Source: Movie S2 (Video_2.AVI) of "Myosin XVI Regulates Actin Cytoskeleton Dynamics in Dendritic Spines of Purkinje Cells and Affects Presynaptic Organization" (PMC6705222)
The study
The authors ask whether myosin XVI, an unconventional myosin found in neurons, has a role in the actin cytoskeleton of dendritic spines (small protrusions that receive excitatory synapses) of mouse cerebellar Purkinje cells, and in synapse organization.

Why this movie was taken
It is a reference recording of F-actin, for comparison with a similar movie of GFP-tagged myosin XVI. It shows a dendrite branch of a live Purkinje cell in dissociated mouse cerebellar culture, 15 days in vitro; no knockout or drug treatment is mentioned. Green is F-tractin, a GFP-tagged live F-actin marker; magenta is FusionRed, which fills the cell volume. Both are expressed from a Purkinje-cell-specific promoter. It is a single panel with both channels merged: one spinning disk confocal plane at 37°C, denoised, bleach-corrected and shown as a three-frame rolling average. Frames are about 2 s apart; the printed clock (min:sec) runs from 00:00 to 05:13. Scale bar 2 µm.

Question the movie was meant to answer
Where is the F-actin signal relative to the cell volume marker, and does its shape, brightness or position change over time?

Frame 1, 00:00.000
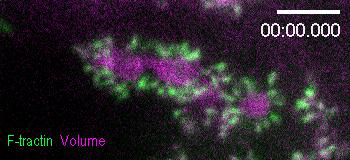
This Purkinje cell dendrite concentrates its filamentous actin in the spines and keeps comparatively little in its shaft. FusionRed fills the cytoplasm and marks a shaft roughly a micrometre thick, while F-tractin clusters in many submicrometre spots along its flanks, most of them probably spine heads. Some spots contain clear volume marker as well as F-tractin, as expected of spine cytoplasm; in others F-tractin dominates. The shaft looks interrupted and some spots isolated, most likely because a single optical plane misses out-of-plane dendrite and thin spine necks.

In hippocampal spines, a dense branched actin network fills the head, while branched and longitudinal filaments run along the neck [PMC5107894]. This scaffold supports the postsynaptic density, which in Purkinje spines faces mainly parallel fibre inputs. Most hippocampal spine actin turns over in under a minute, and a smaller stable pool in about 17 minutes [PMC4122166], so a spine can persist while its actin is largely rebuilt; Purkinje spines probably behave similarly.

The recording asks how far F-actin changes in shape, brightness or position over five minutes, as a reference for myosin XVI. At the start, spots already differ in F-tractin brightness and form: some round, some elongated away from the shaft, and two groups ring-like, one beside the rounded shaft segment and one near the main shaft's tip. That may reflect different actin content, but focus contributes too, and one frame cannot show motility.

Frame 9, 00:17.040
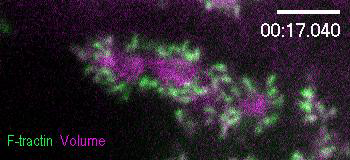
Individual spines are already reshaping their actin within 17 seconds, while the dendrite keeps the same overall arrangement of spines. In the group beyond the rounded shaft segment, one bright F-tractin spot spreads sideways from round to oval over several frames, while its neighbour becomes more compact and shifts slightly to lie more directly beneath it. Next to that shaft segment, a diffuse spot tightens into a brighter one, and on the lower flank of the main shaft a compact spot extends along the dendrite.

The changes differ in direction between neighbours and the FusionRed-filled shaft stays almost in place, so drift of the whole dendrite does not explain them. Local polymerization and disassembly, pushing on the spine membrane, probably do, though slight tilting of a head through the plane could look similar. No spine clearly appears or disappears. F-tractin remains concentrated in the spines, so their actin is changing shape without relocating to the shaft.

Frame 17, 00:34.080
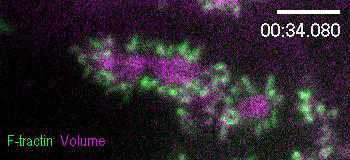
The spines keep remodelling their actin while staying in place, and neighbours change in different ways. Beside the rounded shaft segment, two stacked F-tractin spots narrow and join into one thin streak with a brighter base, pointing away from the shaft. Elsewhere on that segment, an oblique patch dims as a thin strand becomes clearer along the shaft's edge. On the lower flank of the main shaft, a nearly continuous band resolves into a compact bright spot and dimmer neighbours.

Nearer the tip on that flank, a lobe of F-tractin thins by about 00:26 into a short strand pointing away from the dendrite, with little FusionRed in it. Filaments probably fill a thin protrusion there, although a head edge tilting into the plane is possible.

These shifts build over several frames, and FusionRed shows the shaft almost stationary, so local filament assembly and disassembly probably drive them. Two ring-like F-tractin structures behave differently: the one beside the rounded segment persists, while the one near the tip, dim in both markers at its centre, closes into an uneven patch by about 00:30. Either could be actin at the rim of a head or several heads around a gap. Actin stays enriched around the shaft rather than within it, with no clear spine gain or loss.

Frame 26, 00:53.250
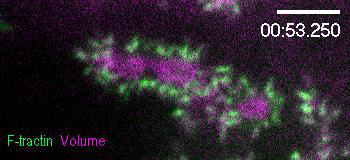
The spines keep rearranging their actin, and even the ring-like F-tractin structure proves transient. Its dark centre holds until about 43 seconds, then fills in as the rim breaks up, leaving an uneven patch with a brighter bar. That argues against a fixed actin rim; a head changing shape, or clustered heads shifting against each other or through the plane, fits better.

Elsewhere, several compact foci flatten. The brightest one on the main shaft's lower flank spreads into a thin band along the dendrite, and a spot between the two shaft segments becomes a short bar. In the outlying group, the upper round spot gradually turns oblique and grows a lateral extension. The streak beside the rounded segment becomes a tapered wedge as F-tractin fills in beside its base.

FusionRed shows the shaft nearly stationary, so these are local changes, probably uneven filament assembly and disassembly along the head membrane. F-tractin stays outside the shaft core, with no clear spine gain or loss.

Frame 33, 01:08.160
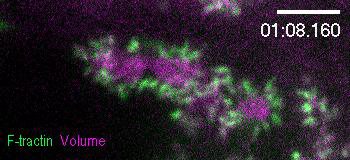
The spines continue to redistribute their actin, and compacting and spreading now occur side by side, so the dendrite shows no common trend. In the outlying group, the upper F-tractin spot flattens over about ten seconds into a wider, dimmer band, while the one beneath it stays bright and rounds up, and a third, below both, becomes a distinct focus. On the main shaft's upper flank, an oblique spot gradually rounds up. Beside the rounded segment, one diffuse spot tightens and brightens, while the wedge on its far side loosens into separate patches.

Because adjacent spots change in opposite ways while the FusionRed-filled shaft barely moves, a general focus shift is unlikely to explain all of this. Each head probably balances filament assembly and disassembly on its own, though an individual head tilting through the plane could mimic flattening or dimming. F-tractin stays enriched outside the shaft core. The newly distinct third focus was already faintly present, so it is not evidence of a new spine.

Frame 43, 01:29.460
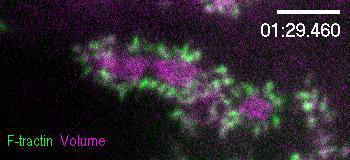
The spines keep remodelling their actin, and one focus completes a rise and fall within about half a minute, so some actin accumulations are much shorter-lived than the spine sites they occupy. In the outlying group, the third F-tractin focus widens into a short bar by about 01:15, rounds up again by 01:23, then fades to a pale patch that still contains FusionRed. The brighter spot just above it persists, so a shared focus change is unlikely. Net filament disassembly probably explains the fading, although that head could have tilted out of the plane.

On the main shaft's upper flank, the spot that had rounded up gradually narrows and points away from the dendrite. Farther along the same flank, a cup-shaped group thickens and brightens; it opens away from the dendrite around a gap about 0.4 µm wide that is dim in both markers, so it may be several heads, or one curved head, around something unlabelled. Below the shaft, an isolated compact spot spreads and dims. Beside the rounded segment, a patch with a dim centre partly fills in, so ring-like actin can form and dissolve at more than one moment. The shaft itself stays put and poor in F-tractin.

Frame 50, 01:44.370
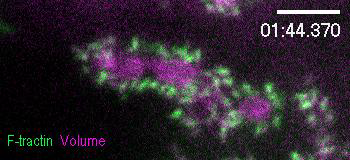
The spines can reverse their actin changes within seconds, so a dimming focus need not mean a lost spine. The isolated spot below the shaft, which had spread and dimmed, draws together again from about 01:38 and is a compact, bright F-tractin focus by 01:44. FusionRed at the site hardly changes meanwhile, so renewed filament assembly or gathering within a persisting head explains this better than a head swinging back into the plane, which should raise both markers.

Around the rounded shaft segment, neighbours diverge again: one F-tractin focus on its outer side fades after about 01:38, while another just beneath the segment stays clear or strengthens. Above them, an elongated spot tightens into a rounder head with a diffuse patch remaining at its base. In the outlying group, the bright round spot broadens obliquely and loses some intensity. Near the far end of the main shaft, a pale lower-flank spot becomes more compact and F-tractin-rich.

The FusionRed-filled shaft hardly moves and remains poor in F-tractin, with no clear spine gain or loss.

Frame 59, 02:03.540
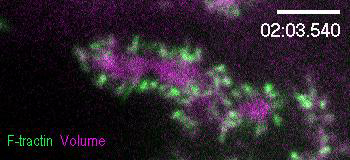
The spines keep their positions while their actin foci merge, split and extend. In the outlying group, two neighbouring F-tractin spots become bridged from about 01:50 and form one oblique wedge by 01:57, which persists. This could be one head's actin becoming continuous or two heads pressing together; at this resolution, they cannot be told apart. The spot beside it gradually gains F-tractin relative to FusionRed and tightens, so its actin is probably becoming more concentrated.

Actin splits elsewhere: on the main shaft's lower flank, a band resolves into a bright spot and a dimmer neighbour. Close by, a faint, thin F-tractin strand slants away from the dendrite, clearest around 01:55–01:59, then broadens back toward its patch. It lies where a similar strand extended near 00:26, so this site may repeatedly send out a brief filopodium-like extension, or a head edge may cross the plane again.

Above the rounded segment, the round head stays bright while the diffuse patch at its base fades. The isolated focus below the shaft persists as F-tractin becomes continuous with its neighbour. The shaft remains F-tractin-poor.

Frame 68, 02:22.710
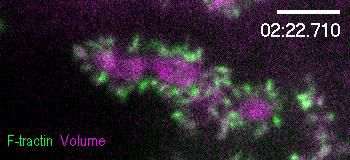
The spines keep redistributing actin on their own schedules, and one shows a clear loss of actin without loss of the spine. In the outlying group, the small spot beside the wedge, which had just concentrated its F-tractin, gives it up again by about 02:20 while FusionRed remains. A head leaving the plane should dim both markers, so net filament disassembly is the likelier reading, although the head could also have rotated. The pale head farthest from the shaft does the opposite, gaining about a third more F-tractin while its FusionRed barely changes, as net filament assembly would. The wedge also fills out into a thicker, more upright, bright block.

Above the rounded segment, the round head dims and draws out into a slender streak pointing away from the shaft, mostly after 02:12. On the main shaft's lower flank, a diffuse patch gathers into a rounder focus, while the bright spot farther along weakens. The shaft stays in place and poor in F-tractin, with no clear spine gain or loss.

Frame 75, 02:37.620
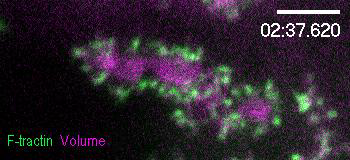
The spines keep shifting their actin, and the heads of the outlying group change the balance of the two markers in different ways. The small spot beside the bright block turns from mostly FusionRed at 02:22 to relatively F-tractin-rich by about 02:33, but only because its FusionRed falls by about a fifth while F-tractin stays low. Its actin has therefore not recovered; the head has probably thinned, rotated or partly left the plane. The head farthest from the shaft continues to brighten into a compact focus, with FusionRed rising too, so more of that head may now lie in the plane. The faint process above the block loses F-tractin while some FusionRed remains, and the block itself stays bright as its upper part broadens.

At the tip of the main shaft, a spot that was mostly volume marker gradually gains F-tractin, while a compact lower-flank focus nearby stretches into an oblique bar by 02:33. Above the rounded segment, the streak's base spreads into a diffuse patch. Where the markers diverge, as at the tip, local filament turnover within persisting spines fits best. The shaft remains nearly stationary and poor in F-tractin, with no clear spine gain or loss.

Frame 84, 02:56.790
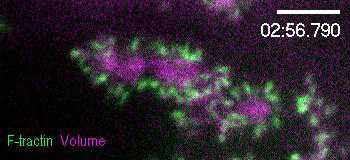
The spines keep rebuilding their actin in place, and one pushes F-tractin outward. Near the tip-side end of the main shaft's lower flank, a patch again sends out a short, slanting F-tractin-rich streak, clearest after 02:54. Little FusionRed accompanies it, so filaments probably fill a thin protrusion, although a head edge tilting into the plane is possible. At the shaft's tip, a spot becomes diffuse until about 02:46, then regains a compact F-tractin focus by 02:54.

Between the shaft segments, another F-tractin ring appears from about 02:44 and persists. F-tractin is scarce at its centre but FusionRed is still present there, so this is probably a ring of actin foci around actin-poor dendritic or spine cytoplasm rather than around an empty gap, though out-of-focus dendrite may add to the volume signal.

Above the rounded segment, the streak's diffuse base tightens into a second focus. In the outlying group, the bright block persists while the compact focus farthest from the shaft fades in both markers into a pale patch, which may partly mean leaving the plane. The pale head beneath the block gains about half again as much F-tractin with little change in FusionRed. The shaft stays nearly stationary and F-tractin-poor.

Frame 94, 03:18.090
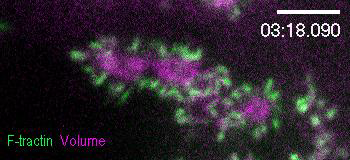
The spines keep remodelling their actin in place, and another faded focus recovers. In the outlying group, the pale patch farthest from the shaft gathers F-tractin again from about 03:09 and is a compact focus by 03:18. FusionRed rises with it by about half while F-tractin nearly doubles, so the head has probably moved back into the plane or filled out, with some added filament assembly. Nearby, the bright block rounds up, and the head beneath it brightens in both markers. The faint process above the block narrows from beaded patches into a tapered, curved strand that reaches the head. Both markers fill the strand, so it is a cytoplasmic process with some actin, perhaps a neck or thin protrusion, rather than a bare actin bundle.

Above the rounded segment, the upper of two foci lengthens into a streak pointing outward while the lower one stays as its base. The slanting lower-flank streak persists but looks shorter and more separate from its patch by 03:18. Below the shaft, the isolated focus spreads into a looser patch. The FusionRed-filled shaft stays nearly still and F-tractin-poor, with no clear spine gain or loss.

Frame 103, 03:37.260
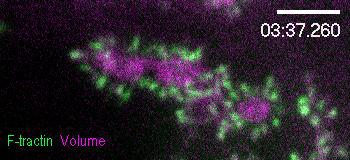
The spines keep rearranging their actin in place, and the brightest head in the outlying group divides its actin into two accumulations. Its round F-tractin block stretches obliquely by about 03:29, then resolves into two stacked foci by 03:37. Actin probably builds at opposite ends of one head while thinning between them, although two overlapping heads sliding apart would look the same. The strand beside it breaks into separate patches and fades in both markers, so it more likely leaves the plane or thins than loses actin alone.

On the main shaft's lower flank, the slanting streak shortens into a rounder focus against its patch, as a retracting protrusion would, while a neighbouring spot tightens and brightens. Below the rounded segment, a small focus gradually lengthens into a bar. Above it, the outward streak loses F-tractin and becomes diffuse as its base stays compact. The ring between the shaft segments flattens, its lower edge joining into a band. The shaft remains F-tractin-poor, with no clear spine gain or loss.

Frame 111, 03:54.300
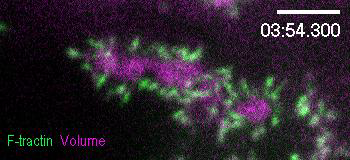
The spines keep rebuilding their actin in place, and the divided accumulation in the brightest outlying head proves temporary. Its two stacked F-tractin foci are most distinct near 03:46, then rejoin into one oval by about 03:52, in which FusionRed becomes slightly more evident. This fits actin redistributing inside one head better than two heads separating for good, though overlapping heads remain possible.

Above the rounded segment, the diffuse outward streak condenses into a compact, bright focus by about 03:44 and stays that way. The base beside it does the opposite: it loosens and, from about 03:48, extends a thin, slanting F-tractin strand, clearest after 03:52. Filaments probably push out a small protrusion there, although an edge tilting into the plane could look similar.

The outlying focus farthest from the shaft fades again after its earlier recovery, while a lower-flank spot on the main shaft tightens and brightens. The ring between the segments stays flattened above a bright lower band. The shaft stays nearly still and F-tractin-poor, with no clear spine gain or loss.

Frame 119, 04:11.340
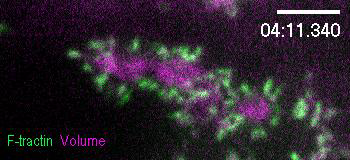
The spines keep rebuilding their actin in place, and the small protrusion beside the rounded shaft segment proves short-lived. Its slanting F-tractin strand thickens and blurs by about 04:02, then shortens into a patch, as a retracting protrusion would, though an edge leaving the plane could look similar. The compact focus next to it lengthens outward into a thicker streak, while a slender spot farther along the same side rounds up.

Below the segment, separate patches join into an oblique loop with a dim centre, clearest from about 04:09; actin at a head's rim or two adjoining heads would both fit. In the outlying group, the bright oval spreads its F-tractin more evenly and loses its bright core, while two faint spots beside it join into a slender bar. On the main shaft's lower flank, a compact focus stretches along the dendrite.

The shaft stays nearly still and F-tractin-poor, with no clear spine gain or loss.

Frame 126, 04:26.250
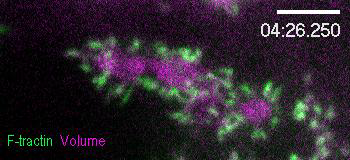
The spines keep rebuilding their actin in place, and the bar that formed in the outlying group comes apart almost at once. Its F-tractin separates into an upper and a lower spot by about 04:16–04:20, and both persist, so the bar was more likely a brief alignment or contact of two heads than a lasting merger. The bright oval beside it regains concentrated F-tractin, but at two ends rather than one, with a shallow pinch between them by about 04:20–04:26; filaments probably reassemble at both ends of the same head, or two heads overlap.

On the main shaft's lower flank, a broad patch thins into a crescent by about 04:16, then into a narrow slanting streak beside a paler patch containing both markers. This could be actin confined to one side of a head or a thin neighbouring protrusion. At the shaft's tip, a compact spot draws out and loses F-tractin faster than FusionRed, which favours net disassembly, though some of the head may be leaving the plane. The oblique loop below the rounded segment persists, its centre dim in both markers, so it probably surrounds a gap. The shaft stays nearly still and F-tractin-poor, with no clear spine gain or loss.

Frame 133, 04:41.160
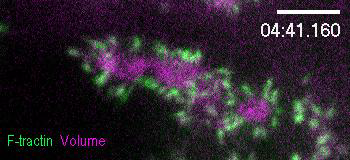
The spines keep rebuilding their actin in place, and the brightest outlying head again divides its actin clearly in two. The pinch in its F-tractin deepens until two stacked foci stand apart by about 04:30–04:32, still evident within an upright column at 04:41. This repeats the split seen near 03:37, so two persistent accumulation sites, or two overlapping heads, now look likelier than a chance thinning.

On the main shaft's lower flank, the slanting streak shortens and broadens from about 04:32, ending as a blunt F-tractin focus against its patch. That fits a thin protrusion retracting, although tilting could contribute. Above the rounded segment, the streak loses its bright core as F-tractin spreads along its length, while the spot beside it becomes more distinct. Below that segment, the oblique loop fills in from about 04:32, so its dim centre was temporary. On the upper flank near the tip, a compact spot loosens and a thin oblique strand is visible by 04:41, possibly a small new protrusion.

The shaft stays nearly still and F-tractin-poor, with no clear spine gain or loss.

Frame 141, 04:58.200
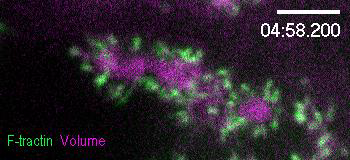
The spines keep rebuilding their actin in place, and the slanting streak on the main shaft's lower flank returns. The blunt F-tractin focus there draws out again by about 04:51 into a thin, dim strand running alongside a paler patch that contains both markers. Its earlier shortening was therefore not a final retraction; this site probably extends actin repeatedly, or a thin neighbouring process rocks through the plane. The next spot toward the tip does the opposite, tightening and brightening, while the oblique strand seen on the upper flank at 04:41 fades, so it was brief.

In the outlying group, the two stacked foci blend from about 04:45 and F-tractin ends concentrated in the lower one, which fits actin shifting within one head, though overlapping heads remain possible. Below the rounded segment, the filled-in loop flattens into an oblique bar by about 04:54. Between the shaft segments, a diffuse spot becomes a compact focus. The shaft stays nearly still and F-tractin-poor, with no clear spine gain or loss.

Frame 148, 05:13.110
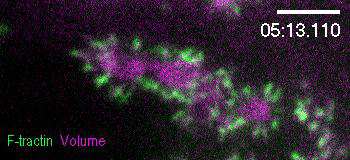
The spines are still rebuilding their actin as the recording ends. Above the rounded segment, two heads briefly share a bright F-tractin focus where their bases meet, around 05:00–05:02. From about 05:06 they separate: the streak shortens into a thicker, brighter oval and its neighbour becomes more diffuse. Filaments probably concentrate in one head as they disperse in the other, though tilting could contribute. At the shaft's tip, a rounded mixed spot draws out into a narrow, F-tractin-tipped process with FusionRed behind it, suggesting actin accumulating at a protrusion's end.

On the lower flank, the recurring slanting strand shortens again into its patch, while a compact focus nearby stretches along the dendrite. In the outlying group, an elongated process resolves into two spots.

Over five minutes, F-tractin stays concentrated around a nearly stationary, F-tractin-poor shaft. Its foci change shape and brightness within seconds, without clear spine gain or loss, so these spine sites outlast their actin arrangements.

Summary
This Purkinje cell dendrite keeps its F-actin mainly in spines around a FusionRed-filled, F-tractin-poor shaft, and rearranges it continuously while the spine sites largely stay put. In hippocampal spines most actin turns over in under a minute, with a smaller stable pool [PMC4122166]; the changes here fit uneven filament assembly and disassembly, though turnover itself was not measured. Across the spine zone, the F-tractin pattern stays well correlated with itself over 17 seconds (0.84), less over a minute (0.63) and weakly over four minutes (0.24); the FusionRed pattern ends less changed (0.48), so the spines also reshape but their actin changes more. A focus below the shaft dimmed and recovered by 01:44 with FusionRed steady, and an outlying head gained F-tractin by 02:25 in the same way; another recovery by 03:18 raised both markers, so focus contributed. The brightest outlying accumulation formed a wedge by 01:57, a block by 02:22, two foci from 03:37 to about 03:50 and one oval by 03:52, then was clearly split near 04:30 and reblended from 04:45. Thin F-tractin strands were brief, as beside the rounded segment around 03:48–04:02. No spine was clearly gained or lost by 05:13. Such a labile scaffold could let heads adjust shape while synaptic sites persist, but synapses were not labelled.

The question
F-tractin is enriched in spine-like structures flanking the FusionRed-filled shaft, overlapping the volume marker to varying degrees; the shaft core stays F-tractin-poor in every frame shown (00:00, 01:29, 02:37, 04:11, 05:13). Shape and brightness change over seconds to tens of seconds. Foci shift locally within or between neighbouring heads, but do not relocate to the shaft; drift of the whole dendrite is only about 0.1 µm. The movie answers clearly for location and shape change, but only partly for brightness and movement: one plane cannot exclude heads tilting through focus, averaging blurs events faster than about six seconds, and bleach correction weakens slow intensity comparisons. Comparison with myosin XVI needs its own movie.

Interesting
First, actin repeatedly returned to similar arrangements: the outlying head split near 03:37 and 04:30, and strands extended from one lower-flank site around 00:26, 01:57, 02:54, 04:26 and 04:51. This could mean preferred assembly sites; I am fairly sure of the recurrence, less of the cause. Fast volumetric imaging plus Arp2/3 or formin inhibition would test it.

Second, neighbouring spines often changed oppositely, as in the outlying group at 01:08, 02:22 and 02:54, suggesting control within each spine. I am fairly confident of the divergence, but not of statistical independence. Cross-correlating volume-normalised F-tractin across many spines, with calcium imaging and with synaptic activity blocked, would test it.

Third, ring-like and cup-like structures differed in lifetime and content. A ring near the tip closed by about 00:30 and a loop below the rounded segment filled from about 04:32, both dim in FusionRed as well as F-tractin at the centre, whereas a bright cup on the upper flank, open away from the dendrite around a similar gap, lasted throughout. Heads may surround an unlabelled object, perhaps a bouton. The ring from 02:44 is different, because FusionRed remains in its centre. Confidence in the bouton idea is low, since several heads could align by chance. Three-dimensional super-resolution imaging with membrane and VGluT1 labels would show what fills each centre.

